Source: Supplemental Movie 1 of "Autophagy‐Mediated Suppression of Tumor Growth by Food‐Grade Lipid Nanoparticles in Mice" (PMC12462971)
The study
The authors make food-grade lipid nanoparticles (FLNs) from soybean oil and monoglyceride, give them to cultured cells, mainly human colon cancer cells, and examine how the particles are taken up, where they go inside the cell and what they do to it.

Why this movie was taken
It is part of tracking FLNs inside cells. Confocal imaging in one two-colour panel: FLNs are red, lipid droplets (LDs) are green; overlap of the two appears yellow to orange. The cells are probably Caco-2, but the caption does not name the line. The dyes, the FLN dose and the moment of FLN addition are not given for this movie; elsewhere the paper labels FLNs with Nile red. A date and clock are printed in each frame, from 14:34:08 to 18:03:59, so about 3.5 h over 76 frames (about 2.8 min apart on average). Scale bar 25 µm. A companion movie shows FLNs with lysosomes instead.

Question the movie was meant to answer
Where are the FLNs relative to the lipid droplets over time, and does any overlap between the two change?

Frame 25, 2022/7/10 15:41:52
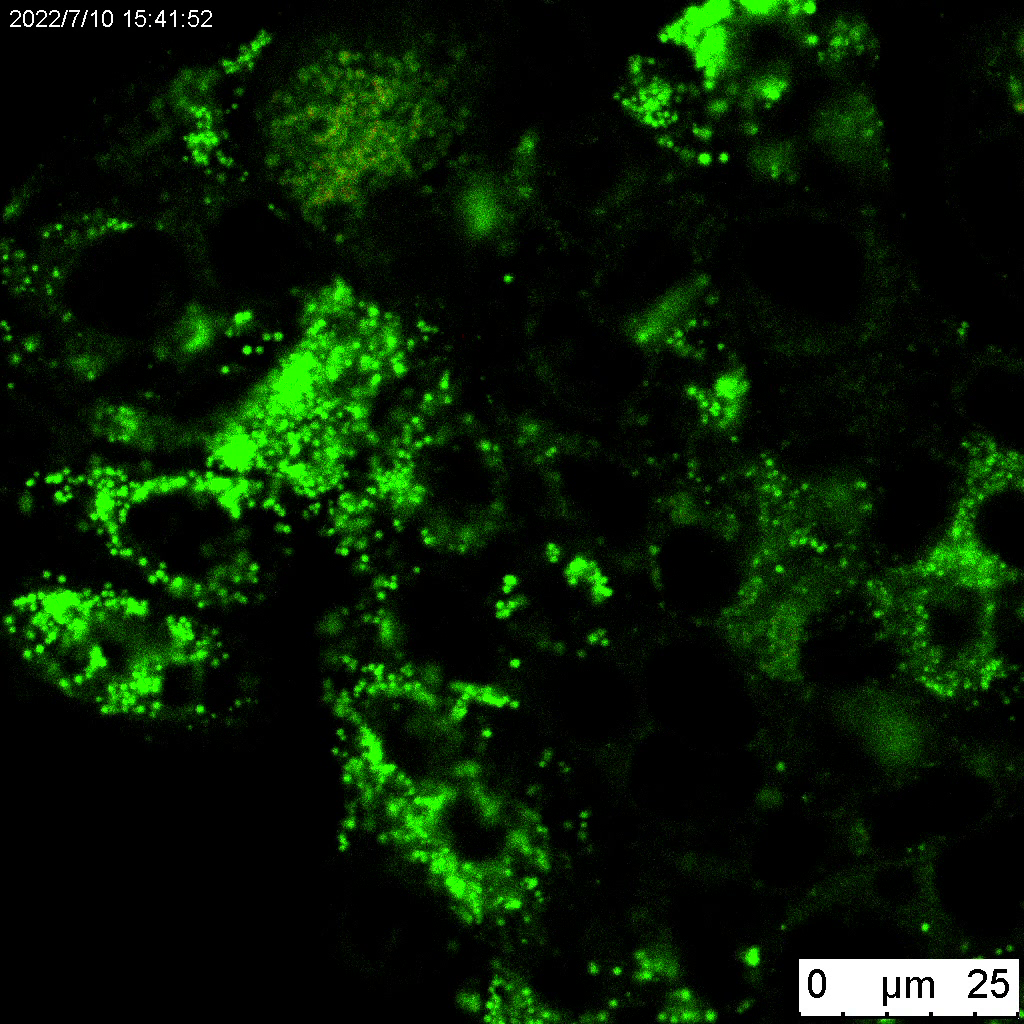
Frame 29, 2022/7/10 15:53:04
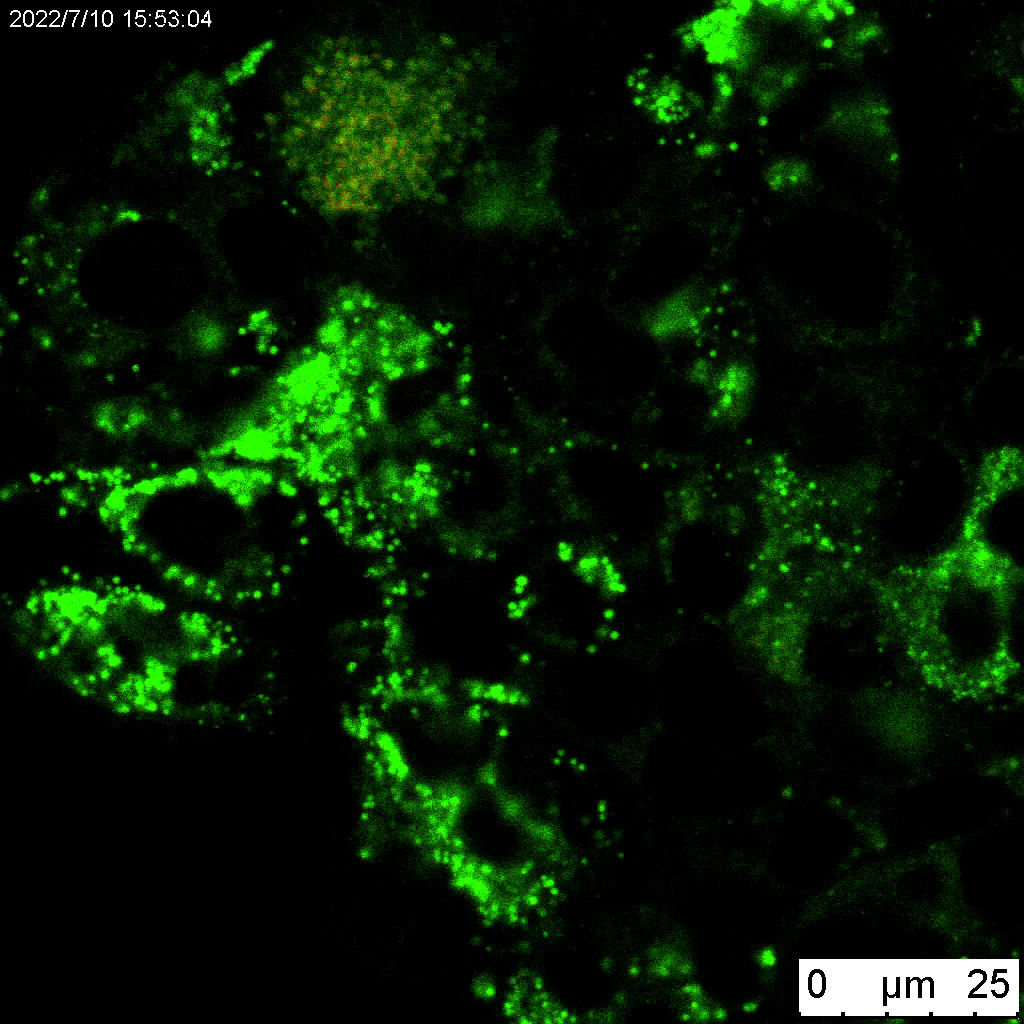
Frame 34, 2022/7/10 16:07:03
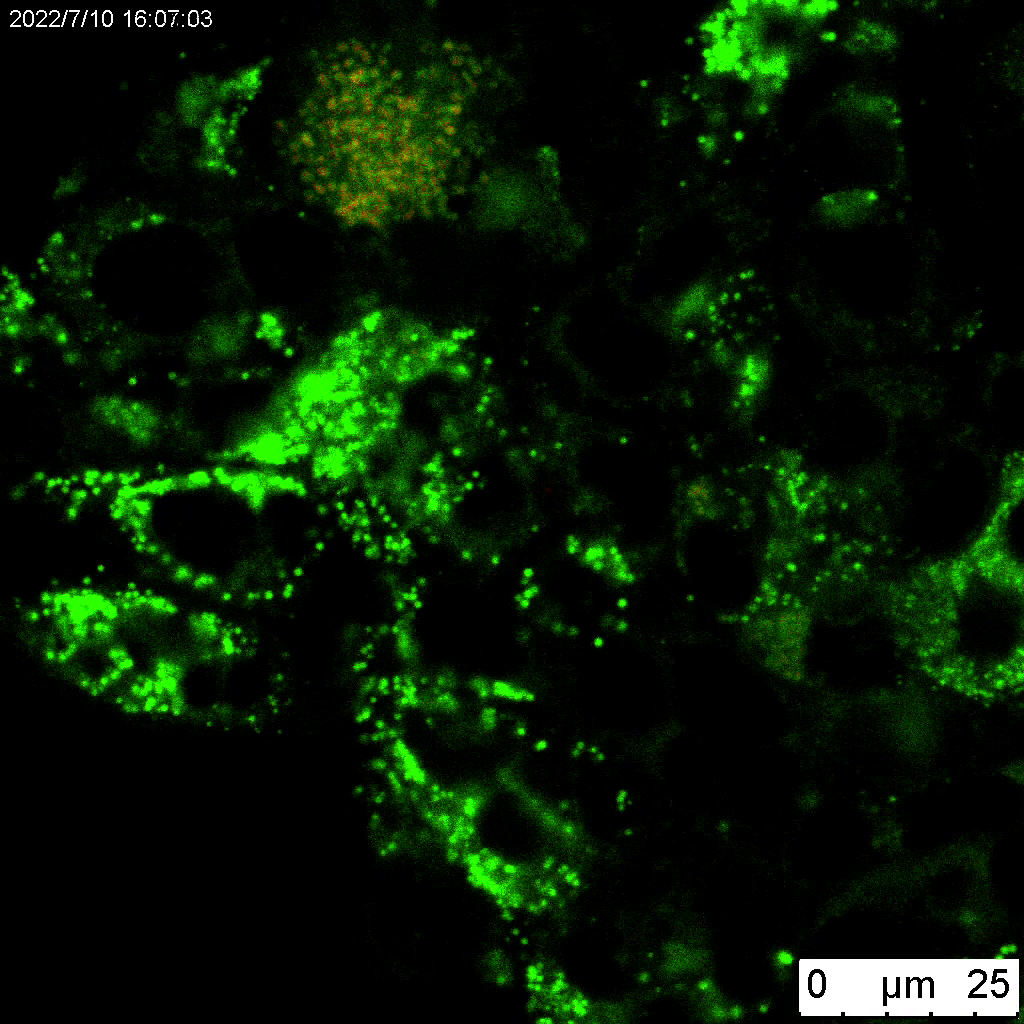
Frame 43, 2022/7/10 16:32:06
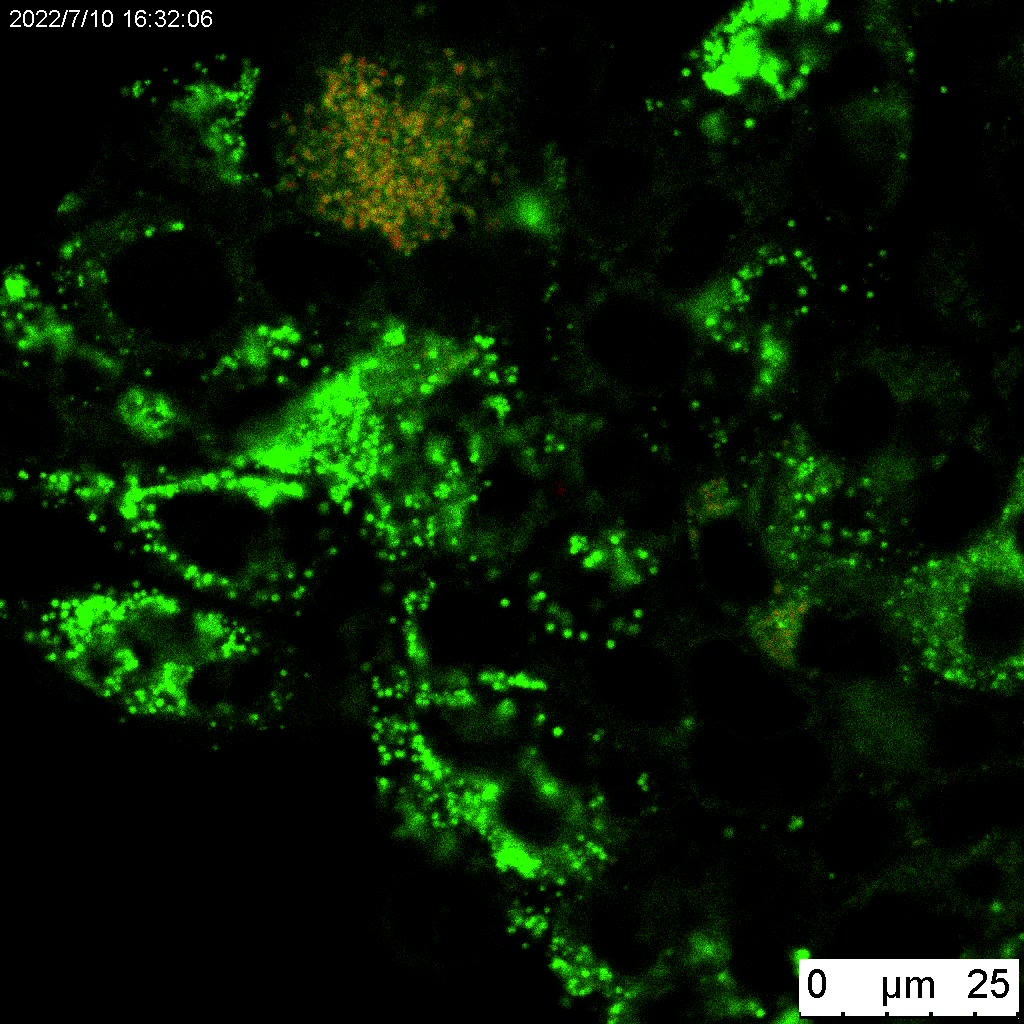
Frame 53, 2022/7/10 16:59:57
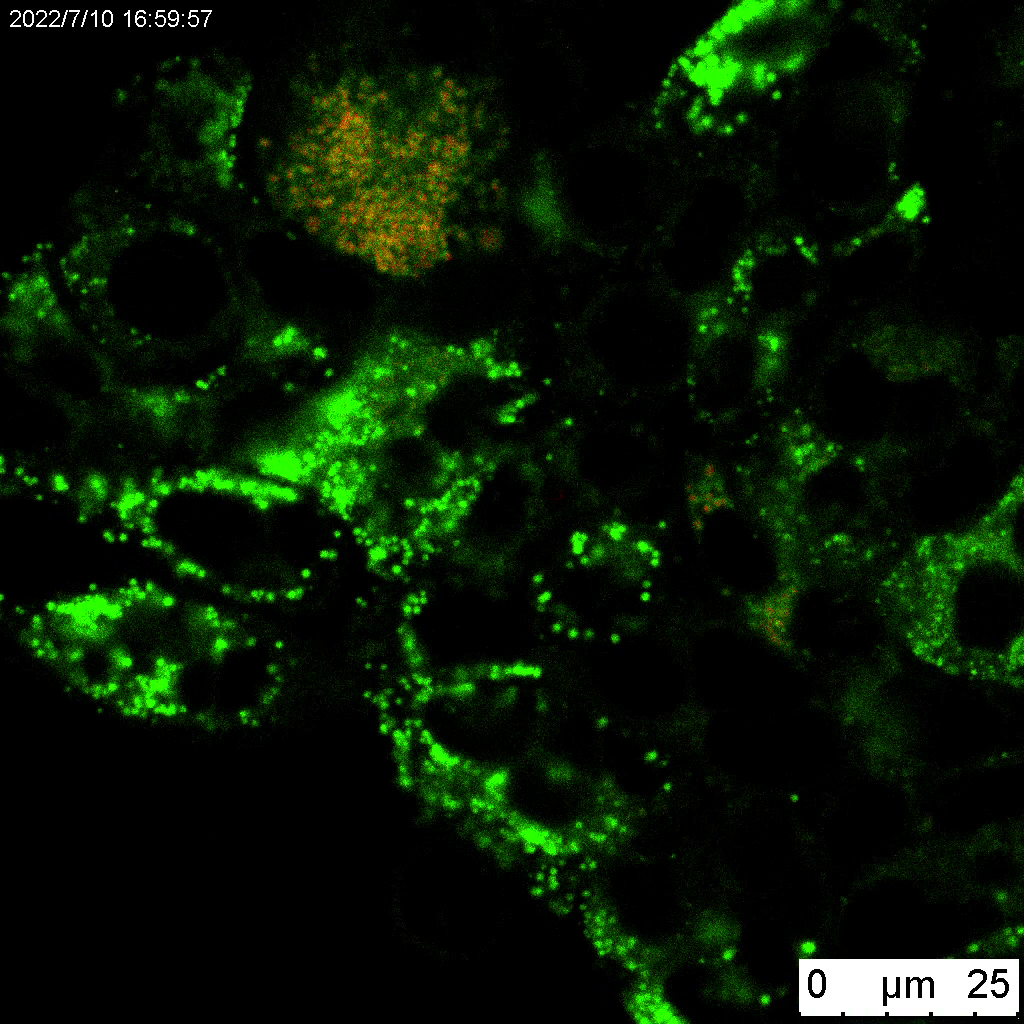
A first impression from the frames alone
The apparent exclusion from droplets could be a polarity readout of the FLN dye. Frames: strong FLN signal occurs only where droplet marker is weak. Knowledge: Nile red emits at shorter wavelength in neutral lipid and farther red in polar lipid or membranes. Inference: if Nile red labels the FLNs here and the FLN channel collects only far-red light, dye in triglyceride droplets could be undercounted or spill into the saturated droplet channel, while dye in phospholipid-rich granules would stand out. The map could then show lipid polarity rather than particle location. The dyes are not stated for this movie.

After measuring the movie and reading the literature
Nanoparticle dye fills one cell, misses bright droplets
Nearly all of the red nanoparticle signal builds up in the dim granules of one cell and two small patches, out of 16 regions measured, and the movie gives no positive support for the idea that the dye is merely hidden in the bright fat droplets by a colour shift.

The first reader noticed that strong nanoparticle (FLN) signal appears only where the droplet marker is weak, and suggested that the FLN dye, if Nile red, reports lipid polarity rather than particle position. The decisive tests, a spectral scan or a covalent label, do not exist for this movie, so cause remains untested.

The pixel statement holds. After removing the constant red share of the green display, labelled area grows from nothing at frame 1 to 27,087 pixels at frame 76; only 7 lie on bright green, although about 20,600 bright pixels are available.

The description needs changing. In 16 measured green regions, 3 are clearly labelled: one granule-filled cell, holding 93% of the red, and two small patches. The other 13 show 0-0.6% labelled green pixels. Equally dim green objects are labelled in 97% of cases in the granule cell and 1.9% elsewhere. Region therefore predicts label better than marker level. Within the granule cell red and green go together, with correlation 0.53-0.71, lost on shifting, and its granules were green before they became red.

Not everything agrees. Other regions do gain a little red, up to about 3.6 units against 67, and the brightest droplets gain least (0.33 against 1.27 in dimmer objects). Polarity would also predict that order, although clipping could produce it.

Other predictions of the polarity reading come out against it. Red objects without green, presumably oil-based FLNs, show green at about 1% of red or less. Weakly green areas, where membranes should redden if free dye were everywhere, hardly change overall. Green in the granule cell slips from 82 to 77 as red climbs. The authors' Nile red-stained droplets are bright in a red channel. Movie 2 shows that red can be seen on bright green, though its cause there is open.

I favour uneven delivery, about 65%, with polarity as main cause about 15%. What the labelled compartments are, and why one cell takes so much, was not tested.

The paper cites this movie for FLN-droplet colocalisation, and Fig. 1C appears to show the same granule cell beside a mostly unlabelled neighbour. Fig. 4A has no droplet marker; supplementary images could not be opened. No spectral or leakage control appears in the passages read. That Nile red reports polarity and can leave its carrier is established and spectrally tested in PMC4355425 and PMC4705582. The finding is a known caution that this movie does not support.

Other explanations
1. Polarity readout as the main cause (first reader; about 15%). For: Nile red shifts to shorter wavelength in neutral lipid; FLN label elsewhere is Nile red; PMC5665660 reads neutral lipid at 500-580 nm and phospholipid at 600-700 nm; the small late gain outside is lowest in the brightest droplets, though clipping and the curve fit could do this too. Against: presumed oil-based red objects show no green; weakly green areas do not redden overall; equally dim green objects differ by region; green in the granule cell falls 82 to 77 while red rises; Fig. 1B shows Nile red-stained droplets bright in a red channel. Decisive test (spectral or covalent label) not available.
2. Clipped green display masks red (about 4%). Against: Movie 2 shows red excess up to 178 where G>180 and median net red near 30 at G>200; the cause of that excess (uptake, bleed-through, gain) is unproven.
3. Red in granules is a red-shifted form of a BODIPY-type dye, or autofluorescence (about 12%). For: granules are green first, red rises in place, green falls slightly; red-shifted BODIPY dimers exist (PMC6667493, abstract only). Against: expected where dye is densest, the bright droplets; green dye unidentified.
4. The granule cell is dying or damaged and admits label: can coexist with the best explanation; not separable here.
About 4% for anything not considered.

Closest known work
Nearest, opened in passages: PMC4355425. Nile red from polymer nanoparticles passes into prostate cancer cells by contact; recorded spectra suggest the dye in cells is no longer with the particles; it states non-polar lipid is seen yellow, polar lipid red. Same: the dye reports its lipid surroundings, not necessarily the particle. Differs: other particles and cells, and spectra were recorded. Left as new here: only the count for this movie (label in 3 of 16 regions); no new principle.
Also opened in passages: PMC4705582 (Nile red 668 spectra and lifetime separate intact particles from released dye; notes droplets and particles in endosomes look alike); PMC5665660 (Nile red split into neutral and phospholipid channels; also notes broad emission); PMC5707566 (Nile red corn-oil emulsions in Caco-2; closest material and cells; passages do not discuss polarity).
Abstract only: PMC4045892 (dye-triglyceride conjugate for tracking oil nanocapsules, the covalent control); PMC6667493 (red-shifted BODIPY dimers).

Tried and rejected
Raw red in bright droplets was rejected as FLN signal: present at frame 1 and constant, about 0.17 of green in Movies 1 and 2. A green gain from spill into unclipped granules was sought and not found. Pixel exclusion as a rule of marker brightness was rejected by brightness-matched peaks and by region counts. My own stronger wording, that other cells receive practically nothing, was narrowed because small gains occur in several regions. Movie 2 lysosomes seem to gain red from about f22-28 (20% of peaks with G>100 exceed 25 by f60), but green also brightens and clips, so it is used only to show red is visible on bright green. Searches for Nile red leaking from lipid nanocarriers found no closer open paper.

